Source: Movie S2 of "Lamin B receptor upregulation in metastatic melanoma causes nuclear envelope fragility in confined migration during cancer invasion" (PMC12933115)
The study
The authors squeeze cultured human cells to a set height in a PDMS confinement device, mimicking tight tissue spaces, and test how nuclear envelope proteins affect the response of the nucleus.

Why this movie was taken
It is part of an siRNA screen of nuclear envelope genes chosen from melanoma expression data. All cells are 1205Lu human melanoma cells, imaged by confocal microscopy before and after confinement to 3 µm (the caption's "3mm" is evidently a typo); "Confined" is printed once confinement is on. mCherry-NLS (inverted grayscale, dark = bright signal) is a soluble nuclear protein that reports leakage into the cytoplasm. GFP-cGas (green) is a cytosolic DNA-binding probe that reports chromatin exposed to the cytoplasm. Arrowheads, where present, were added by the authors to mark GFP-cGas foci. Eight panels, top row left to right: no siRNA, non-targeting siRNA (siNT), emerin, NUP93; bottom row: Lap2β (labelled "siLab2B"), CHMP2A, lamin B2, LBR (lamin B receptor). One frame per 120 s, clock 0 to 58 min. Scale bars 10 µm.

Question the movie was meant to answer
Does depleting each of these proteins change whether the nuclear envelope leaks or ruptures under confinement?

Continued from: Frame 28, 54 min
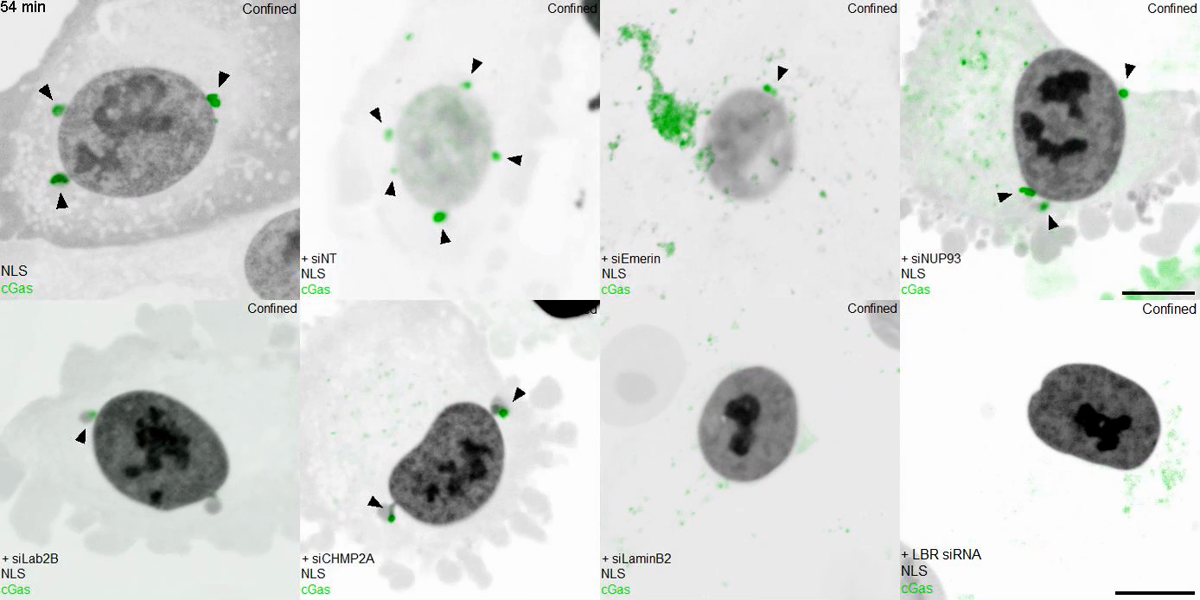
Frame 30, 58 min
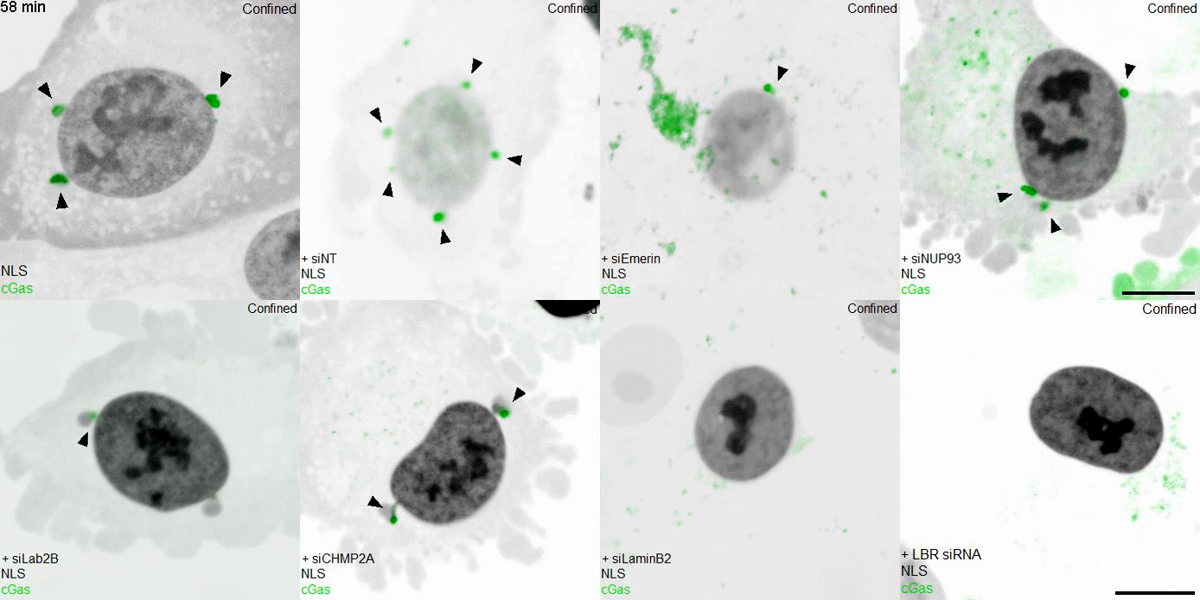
The Lap2β-depleted nucleus is probably refilling its ruptured herniations: the bulge beside its cGAS focus becomes rounder and denser with mCherry-NLS, and the opposite bulge persists. The CHMP2A-depleted nucleus ends with a nuclear-to-cytoplasmic NLS ratio about 20% above its low at 34 min, as its nucleus gains slightly and its cytoplasm pales. Both favour partial resealing, or at least slower leakage, though a low level of remaining CHMP2A cannot be excluded. Elsewhere cGAS stays at rupture sites without clear recovery, and the NUP93-depleted cell still replaces edge blebs.

The lamin B2- and LBR-depleted nuclei end the hour without visible leakage or rim foci, the latter's notch easing slightly. The controls and the emerin-depleted nucleus leaked by 6 min, NUP93 by 8–10, CHMP2A by 10 and Lap2β by about 24. Depletion therefore need not weaken the envelope. Because LBR binds B-type lamins, losing either could perhaps soften their shared linkage; LBR is also a sterol reductase needed for cholesterol synthesis [PMC4951196], so its loss might instead change the membrane. However, the LBR nucleus hardly spread and neither nucleus clearly blebbed, so weaker flattening or cell-to-cell variation could explain their survival. The CHMP2A nucleus spread by only about 15% yet ruptured, so spreading alone is not decisive; nor is one cell per condition.

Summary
A nucleus stays sealed while membrane, pores and lamina hold against internal pressure and import keeps mCherry-NLS inside. At 0–2 min all eight nuclei did so, including the knockdowns. Confinement, on by 4 min, flattened many of them, and membrane herniated in rounded blebs, probably through weak spots in the lamina. The untreated and siNT nuclei leaked by 6 min, and cGAS marked exposed chromatin at their collapsed blebs. The NUP93-depleted nucleus began leaking at 8–10 min and the CHMP2A-depleted one at 10 min. The emerin-depleted nucleus lost about half its NLS by 6 min, probably as the whole cell broke open, and gained a rim focus from 16 min. The Lap2β-depleted nucleus grew long, sealed herniations that emptied at about 24–28 min; cGAS was barely visible there by 28–30 min and strengthened until about 54 min. One of its sites refilled, emptied again by 38 min and refilled from 42 min; the other refilled from 50 min. From about 34 min the CHMP2A-depleted nucleus stopped losing NLS and then slightly regained it, while the controls stayed near a leakage–import balance. The lamin B2- and LBR-depleted nuclei stayed sealed to 58 min.

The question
The movie answers this partly. It shows which of these nuclei failed: both controls (6–8 min), emerin (6 and 22 min), NUP93 and CHMP2A (8–14 min) and Lap2β (24–30 min), while lamin B2 and LBR kept NLS without rim foci (58 min). Depleting lamin B2 or LBR is therefore compatible with an intact envelope, and Lap2β depletion with delayed rupture; NUP93 and CHMP2A resemble controls, slightly delayed. Control cells in three other movies of the study also leak within minutes of squeezing. In another, LBR-depleted cells given back full-length LBR, or LBR lacking its Tudor and RS regions, gain cGAS foci, while those given either of two variants defective in cholesterol synthesis [PMC4951196] do not. That makes a real LBR effect more plausible, again with one cell each. Whether depletion caused the differences here is not settled. Knockdown is not shown, the LBR nucleus hardly spread, and neither survivor clearly blebbed, so they may have been squeezed less. The lamin B2 nucleus paled by about a fifth from 38 to 58 min, but a neighbour faded too and no NLS appeared outside. Emerin's result is clouded by probable cell damage.

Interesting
1. The Lap2β-depleted nucleus carried herniations for many minutes before leaking, and cGAS then built up slowly and dimly, whereas control foci were bright within about 2–4 min. Its membrane may detach from chromatin easily, giving chromatin-poor blebs. Confidence is low to moderate, since this cell has little cGAS. Imaging live DNA and membrane labels at matched cGAS levels would test it.

2. A Lap2β herniation site filled (30–36 min), emptied within 2 min (by 38 min) and filled again (42–58 min). A ruptured spot may reseal, repressurise and tear repeatedly. I am confident of the filling and emptying, less of the cause. Faster imaging with an ESCRT-III or BAF marker, plus photobleaching of the bulge, would show whether each filling follows a seal.

3. The CHMP2A-depleted nucleus is the one with the clearest net recovery: NLS pockets inflate beside its cGAS foci from about 32 min, and its nuclear-to-cytoplasmic ratio rises about 20% from 34 to 58 min. Knockdown may be incomplete, or membrane may close holes without much CHMP2A. Confidence is moderate for the rise, low for the cause. Measuring CHMP2A levels and import in many cells would test it.

